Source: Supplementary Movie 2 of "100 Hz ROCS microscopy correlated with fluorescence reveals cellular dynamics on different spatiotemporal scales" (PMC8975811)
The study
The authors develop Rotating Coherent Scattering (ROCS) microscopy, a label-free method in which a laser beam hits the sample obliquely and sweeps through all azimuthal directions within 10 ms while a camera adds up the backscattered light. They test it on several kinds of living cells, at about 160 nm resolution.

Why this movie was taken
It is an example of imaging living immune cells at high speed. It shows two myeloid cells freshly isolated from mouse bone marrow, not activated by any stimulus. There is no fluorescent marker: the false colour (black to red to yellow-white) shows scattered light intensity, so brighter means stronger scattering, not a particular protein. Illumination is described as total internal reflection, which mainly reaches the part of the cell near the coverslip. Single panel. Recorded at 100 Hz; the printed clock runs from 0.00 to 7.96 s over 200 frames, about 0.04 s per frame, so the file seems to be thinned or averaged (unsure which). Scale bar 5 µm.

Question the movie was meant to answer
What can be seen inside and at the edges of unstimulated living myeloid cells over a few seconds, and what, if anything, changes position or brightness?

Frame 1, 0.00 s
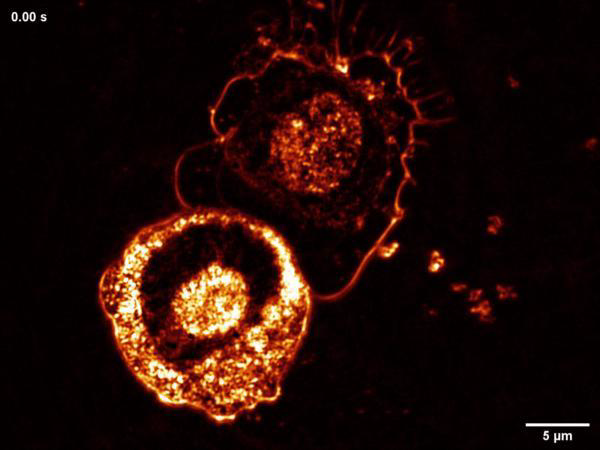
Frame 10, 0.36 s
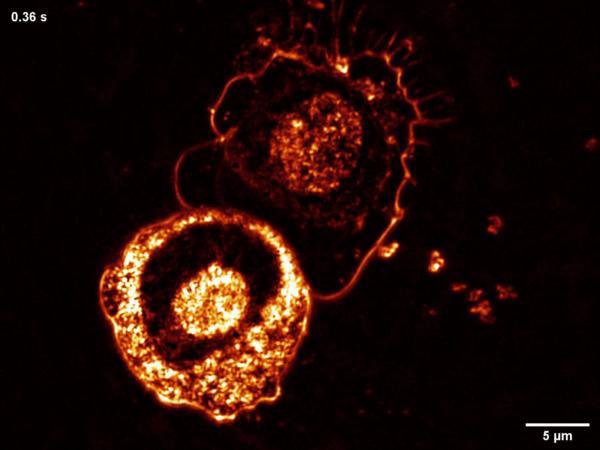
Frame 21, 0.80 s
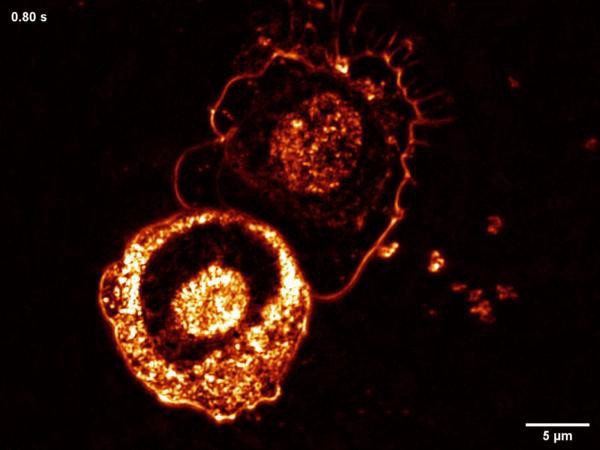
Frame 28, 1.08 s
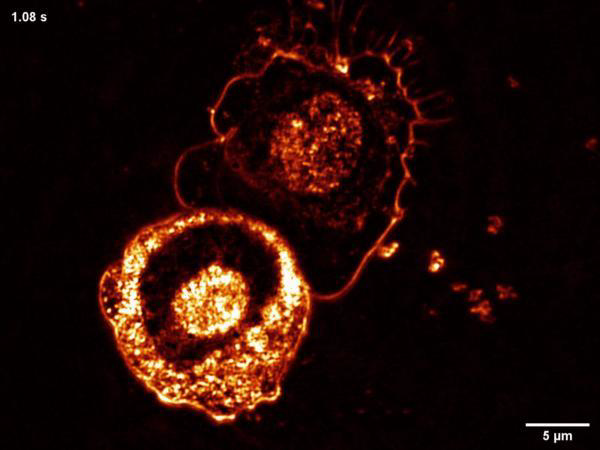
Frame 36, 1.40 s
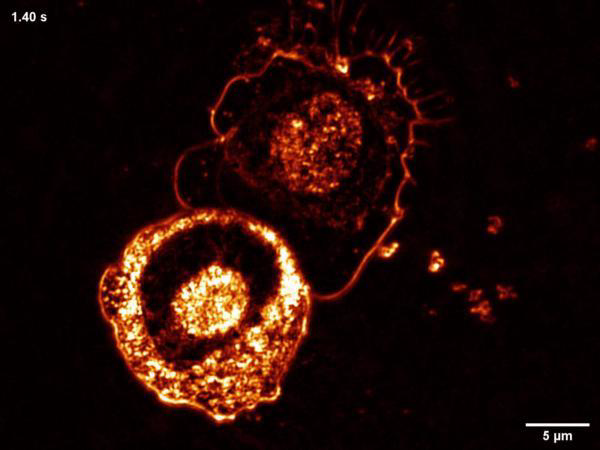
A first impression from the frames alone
The bulge widens first and gains granules only after its membrane has stopped. Seen: the bulge margin moves about 0.2-0.3 µm toward the angular corner, mostly in the first two seconds, then holds. Total scattering in the pocket does not rise clearly during this growth. It rises in the far half only between about 2.7 and 3.9 s, while the adjacent rim dims. Known: blebs grow as cytoplasm is pushed under membrane detached from actin. Inference: fluid may enter freely while granules are held back by remnants of the old cortex at the neck, then leak through. If so, the neck acts as a size filter and the bleb reports cortex pore size without a label. One bulge only, and a change in granule height could mimic filling.

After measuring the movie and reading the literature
A cell blister grows; its filling stays uncertain
On one resting bone-marrow immune cell, part of the edge of a small blister moved out by about a third of a micrometre, mostly within two seconds, but whether its granules were held back and entered later cannot be decided from this single event.

The tests this claim needs cannot be run here: further bulges, a membrane and actin label, and height information. There is one bulge, on one cell, and none in three other movies. My first test of the new space was faulty and is withdrawn.

The lower cell carries a small blister holding bright moving points, probably granules. The first reader proposed that its membrane moves first and that granules, held back by old cortex at the neck, follow after it stops.

The movement is seen clearly. Only the lower corner advances, by about 0.3 µm, mostly in two seconds, while most of the remaining outline stays put. Area shows a fast phase of about 0.8 s and a creep to the end, so the margin slows rather than stops. Drift is excluded. The shape of this growth suits a bleb, which remains an inference. Fig. 2a appears to show the same cell without the blister.

The delay is weaker. Mean pocket scattering is flat during fast growth and rises at about 3 s. The rise sits in the upper and neck-side pocket, not beside the growing corner, and the far half brightens early and again late. In bulge-free rim 3 of 14 arcs change as much over the same interval, 2 of 14 upward, so the step is not clearly special. Rim dimming lasts all eight seconds. It is strong in 3 of 3 arcs beside the upper bulge but absent in the 2 at and just below the growing corner. Far half and rim stay anticorrelated after detrending, the near half and upper pocket do not. Transfer and height change cannot be separated.

The filter idea is neither shown nor refuted. Against it, points are already beyond the neck at frame 1, and the far half has no lag. For it, the strictly defined new strip facing the blister holds no point in frames 1-100 and its first at frame 139, whereas the same depth in the static part holds 0.5-1.6 per 100 px. But that strip is only 11-27 pixels, and the band was already empty before most of the growth, so a few wandering points staying elsewhere is an adequate account. Points did occur at the junction with the rim from frame 9, where bright rim material already lay. Tracking could not detect crossings, and a check showed it is too insensitive to count.

The paper does not discuss the blister. Bleb growth and mobile particles within blebs are known. What is left is one unlabelled example with an undecided delay. Many blebs followed from birth, with labelled cortex and depth, would decide it.

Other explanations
1. Axial change of rim or scatterers within the evanescent field. For: brightness depends steeply on height (established); pocket and rim do not balance. Against: nothing measured; lateral registration does not test height. Probability 0.25.
2. Old cortex as a filter (first reader). For: mean scattering flat during growth; upper pocket correlates best about 1.2 s after area (0.92 against 0.81 at zero lag, a broad peak); 0 spots in the blister-facing new strip for frames 1-100, first at frame 139. Against: spots are already past the neck at frame 1; the far half correlates best at zero lag; the step is away from the growing corner; this peripheral band was already empty in frames 1-10, before most growth (0 per 100 px); the strip is only 11-27 px, so very few independent spot visits are expected. Not refuted. Probability 0.1.
3. Non-bleb protrusion (actin-driven or membrane unfolding). No label to decide. Probability 0.1.
Chance variation of few scatterers is part of the best explanation and can by itself give the step at about 3 s.

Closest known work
Nearest opened paper: PMC7817837 (passages by search terms). Quantum dots tracked in blebs of DLD1 cancer cells; cytoplasm is more fluid in expanding blebs. Same: particle motion inside blebs. Differs: introduced probes, no entry delay at a neck in the passages read, other cell type. PMC3989058 (passages): review of pressure-driven bleb growth in a poroelastic cytoplasm; same growth kind, no granule filtering in the passages read. PMC4964612 (passages): earlier ROCS of J774 cells, no bleb match. Abstracts only: PMC12699424 (bleb expansion with the old cortex degraded) and PMC13064307 (hyaline zone displacing endoplasmic reticulum). Left as new: one unlabelled example at scattering contrast in a neutrophil-like cell; no new mechanism.

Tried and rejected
Withdrawn: my earlier claim that granules reach the new space without detectable delay. The mask of a check included old interior and the rim junction; the strict mask of a check removes the early spots from the blister-facing part. Radial edge from the bulge centre failed where the membrane was dim and was replaced. Neck-crossing tracks: 0 in, 0 out, but the linker finds only 0-1 crossings even at lines inside the pocket, so this is uninformative. Spot diffusion (MSD 0.011 µm² at 0.04 s, 0.032 at 0.32 s) not used, since linking is capped. Drift, duplicate frames and pocket saturation rejected as causes. Not possible here: axial position, membrane and actin labels, raw 100 Hz data, other bulges.

